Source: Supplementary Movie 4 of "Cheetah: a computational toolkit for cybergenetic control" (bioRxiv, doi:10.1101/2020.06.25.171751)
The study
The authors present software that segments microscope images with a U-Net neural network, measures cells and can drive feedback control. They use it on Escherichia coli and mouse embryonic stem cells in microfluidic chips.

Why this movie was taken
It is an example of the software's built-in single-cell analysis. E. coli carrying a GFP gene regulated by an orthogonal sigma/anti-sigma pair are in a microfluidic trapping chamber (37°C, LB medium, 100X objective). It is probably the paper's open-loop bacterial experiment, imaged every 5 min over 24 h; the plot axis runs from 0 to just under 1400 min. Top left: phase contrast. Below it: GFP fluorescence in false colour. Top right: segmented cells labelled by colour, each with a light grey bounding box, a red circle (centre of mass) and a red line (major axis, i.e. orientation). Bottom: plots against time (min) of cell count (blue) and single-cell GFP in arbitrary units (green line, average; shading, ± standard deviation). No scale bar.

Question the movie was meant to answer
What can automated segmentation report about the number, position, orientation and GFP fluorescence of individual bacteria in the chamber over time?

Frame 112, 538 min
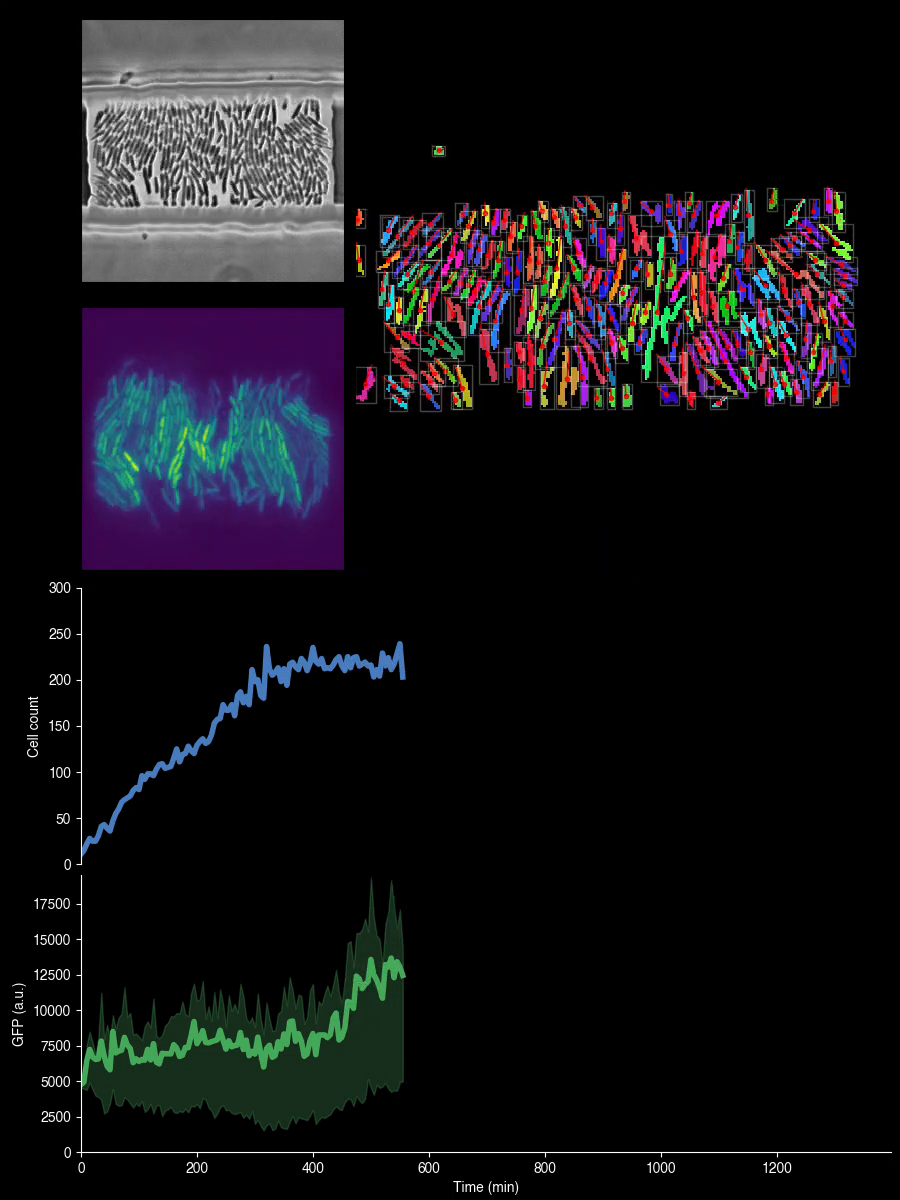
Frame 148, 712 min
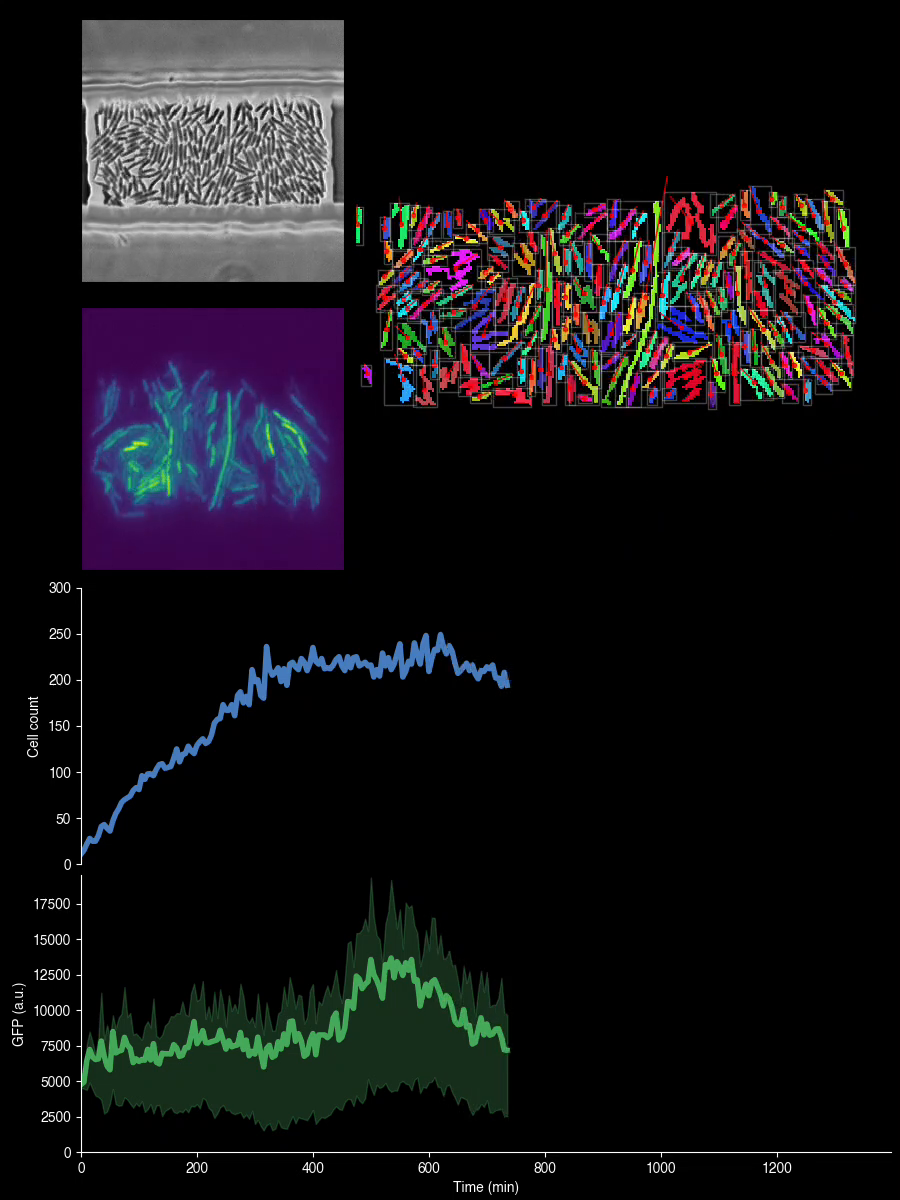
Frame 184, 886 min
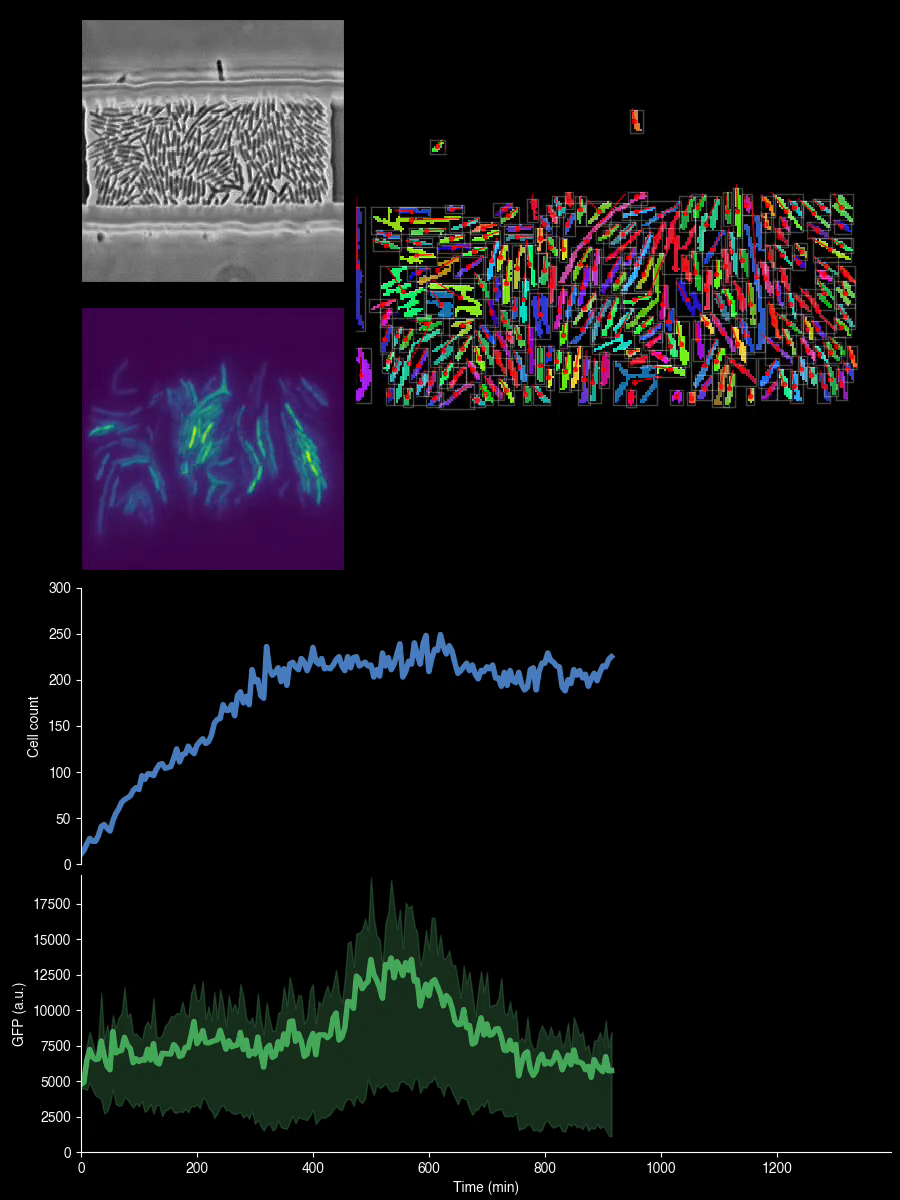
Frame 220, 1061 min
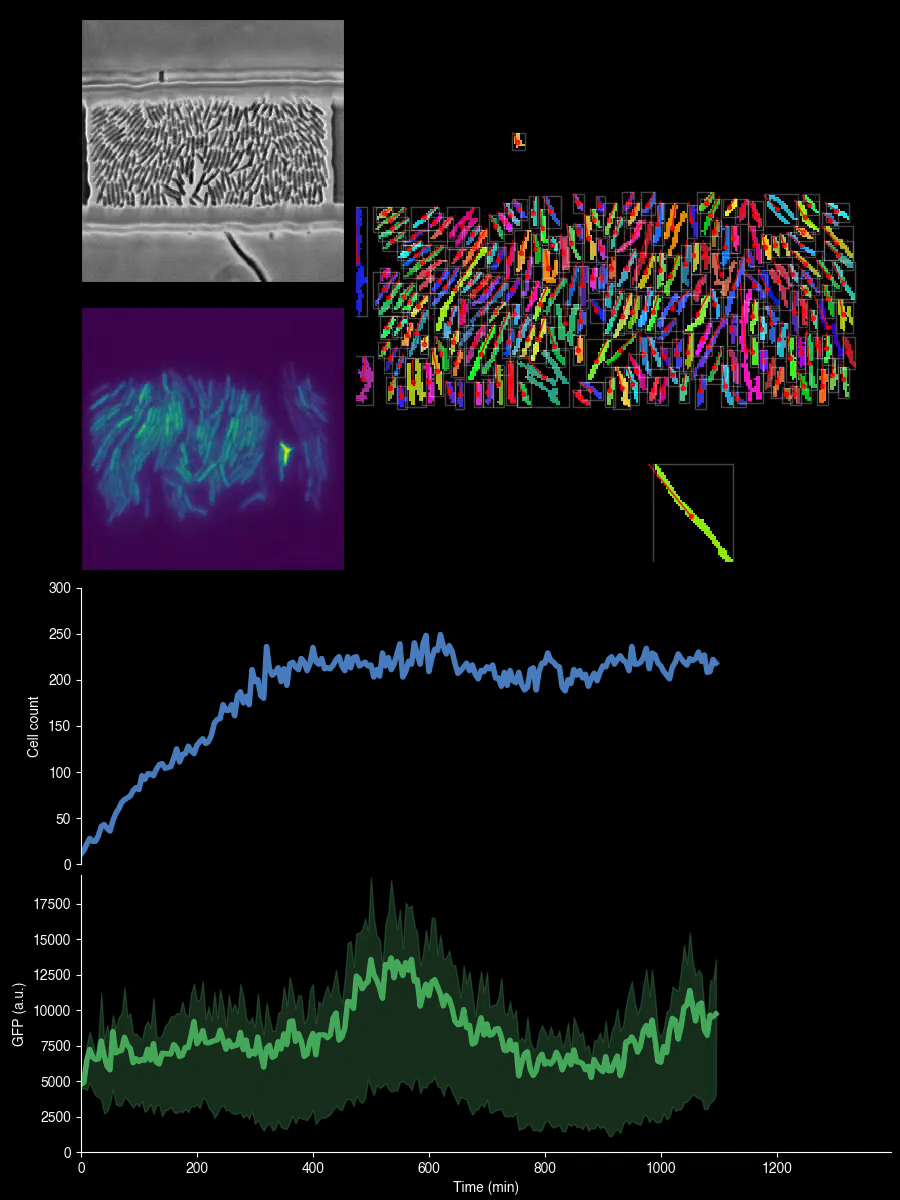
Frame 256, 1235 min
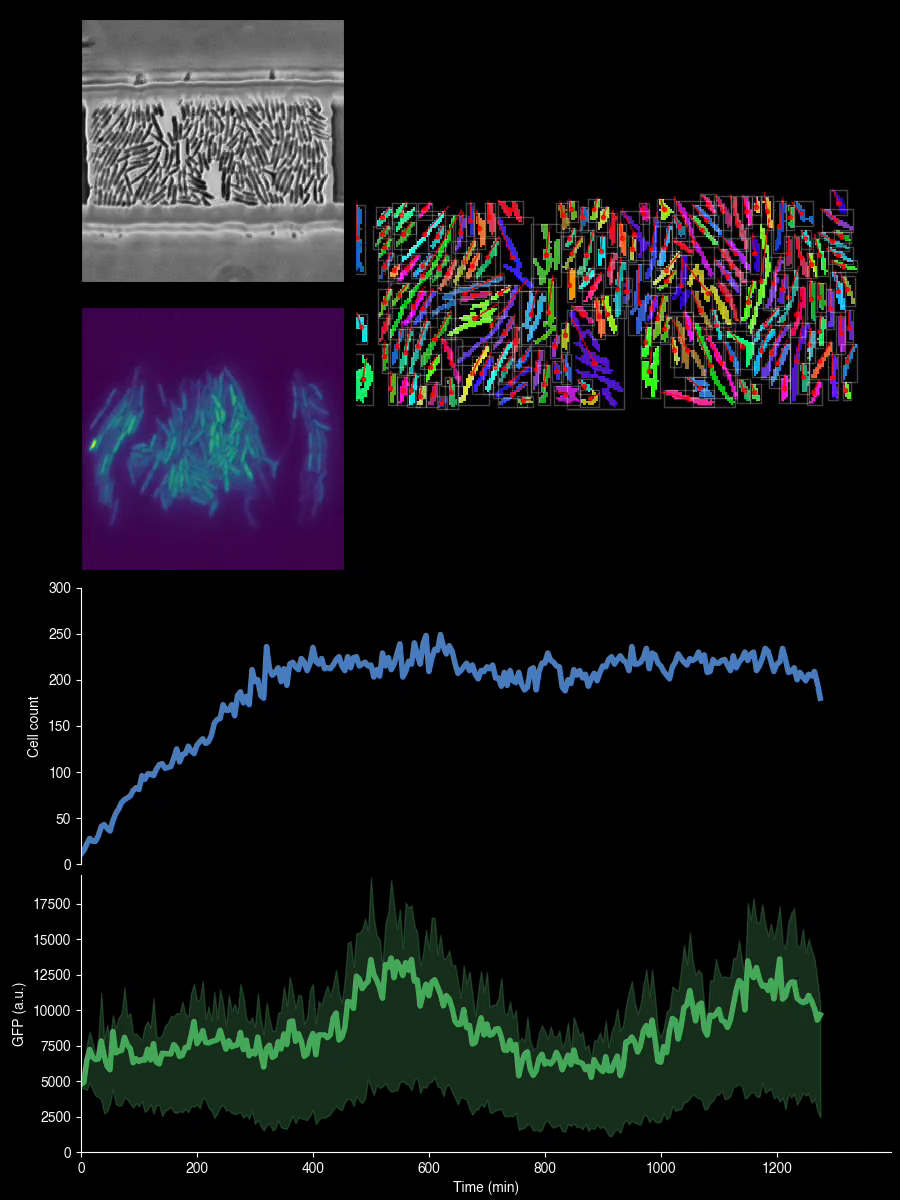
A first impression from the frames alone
Two slow, reversible rises of mean GFP at nearly constant cell number. Seen: mean GFP roughly doubles to near 13,500 at about 540-570 min on the plot's clock, falls to 6,000-6,500, then climbs to a similar peak at about 1150-1210 min and falls again. The count stays mostly near 190-250, and the spread's lower edge moves with the mean. No external input is described for this probably open-loop run. Inference: slow changes in free sigma, growth rate, lineage composition, medium supply or fluorescence focus could each do this. Peaks roughly 600 min apart span many generations, which would be slow for simple sigma/anti-sigma titration and would fit lineage turnover or an environmental drift better. Two peaks don't establish a period.

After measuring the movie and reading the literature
Two slow GFP rises in one bacterial chamber
In one crowded chamber of E. coli the average GFP signal rose and fell twice in a day at near-constant cell number, with all eight strips of the chamber changing in the same direction until about 1230 min and a patch of nearly dark cells driving much of the last fall; the paper plots this curve but does not discuss it.

What cannot be tested comes first: this is one chamber, with no second chamber, constitutive reporter, input record or usable growth rate. The cause of the waves is therefore untested.

The waves themselves are real in the data. The plotted mean goes from about 7,900 to 12,400 (500-600 min), down to 6,300 (780-900) and up to 11,900 (1130-1230), while the count stays between 207 and 221. Movie 1, a separate analysis of the same recording, has the same shape (r = 0.91), and Fig 2C shows it with two segmentation methods. Object area is nearly flat. The shaded band is not symmetric about the line, so it is not literally mean +/- SD.

Instrumental causes are weakened, not removed. A brighter lamp would multiply every cell equally, but in the first rise the dimmest pixels nearly doubled while the brightest hardly changed (x1.93 against x1.04). The second rise is closer to proportional, so partial gain change remains possible there. GFP sharpness does correlate with the mean (0.59), but the change is under half of what a one-pixel synthetic blur gives, and whole-field light rises with cell light.

The first reader leaned towards lineage turnover or environmental drift. Up to 1230 min the pixels favour something shared: 8 of 8 strips rose, fell and rose again, and 28 of 28 strip pairs correlate positively, with a common-mode share of 0.65 against 0.24 for randomly shifted strips. Local patches of bright and dim cells fade in about 100 minutes, faster than the waves. Against this, two strips hardly rose the first time, and strips peaked at different times: 500-630 min for the first wave and 1170-1365 for the second. After 1130 min synchrony is lost: 12 of 28 pairs positive, share 0.17 against 0.26. So the shared reading holds best for the first wave and the trough, and I put it at about one half.

The end is different. A sharply bounded region on the right becomes almost without GFP although phase contrast shows ordinary packed cells. Nearly dark objects rise from 1 of 159 at 1145 min to 49 of 154 at 1440, and 44 of the 49 lie in two neighbouring strips. A low- or non-expressing lineage is the natural inference; descent was not tracked. Here lineage composition does explain much of the fall.

The curve is already plotted in the source paper, whose text leaves the waves and dark lane unmentioned. Ordinary changes in medium, growth or lineage could explain it, so interest is low. The useful message is that this mean GFP trace mixes a chamber-wide change with a late dark patch.

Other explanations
1. Lineage turnover or lateral spread of bright families: fits the streaks, the scattered peak times and the loss of synchrony after 1130 min; against it, all strips moved together earlier. About 25% as main cause of the two rises; it clearly contributes late.
2. Lamp, exposure or gain drift alone: would scale all cells alike. Percentiles 5/50/95 changed x1.93/1.57/1.04 in the first rise and x0.37/0.47/0.74 in the fall; a uniform added background fails too (+730, +1,150, +200). The second rise (x1.9/2.1/1.6) is nearer to proportional, so some gain change is not excluded. About 12%.
3. Fluorescence focus: the GFP fine-scale ratio does correlate with the mean (0.59) and phase sharpness 0.46, which speaks for some focus effect; but a synthetic 1-px blur moves the ratio 0.8 log units against about 0.35 between windows, and light over the whole field rises with the cell signal. About 8%.
4. Segmentation or count artefact: two segmenters agree and object area is flat. About 5%.
5. An unreported input or medium change: Methods describe an input port and a dye to check flow, with no schedule for this run. Untested; part of the 50% in the shared-condition reading.
6. Autonomous circuit oscillation: two waves in one chamber establish no period; untested.

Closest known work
Nearest: source preprint 10.1101/2020.06.25.171751 (opened): same data and same curve in Fig 2C; what it leaves out is any comment, the strip-by-strip comparison and the dark lane. Nearest other paper opened: PMC10718426 (passages): competition in open microchannels with lanes and accelerated fixation; same is the open geometry, which fits the late dark lane; differs in being a model without GFP waves. PMC12864740 (opened, passages): plasmid copy number and loss-of-function spread in synthetic modules; related to the dark lane only. Abstract openings only: PMC13674858 (lanes and inter-lane invasion), PMC7031267 and PMC10431680 (sigma-B pulsing in Bacillus, a different circuit). The strain paper (reference 39) was not found by my searches and not read. Left as new: only the spatial description of one chamber.

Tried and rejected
Growth rate by block matching: synthetic stretches were recovered (0.075, 0.149, 0.196 for 0.08, 0.15, 0.20), but real 5-min pairs left only about 40-100 of 210 blocks in the fit and strain near 0.00-0.02, far below the early growth, so growth rate is not measurable here. GFP gradient/mean as focus (r = -0.90) was rejected because it also falls when cells become more alike. The first Movie 1 digitisation after 1240 min was contaminated by the plot legend and replaced. Dark fractions before about 340 min are invalid because the phase mask includes empty chamber. Extending the synchrony test past 1230 min removed the claim that the second peak and last fall are shared.

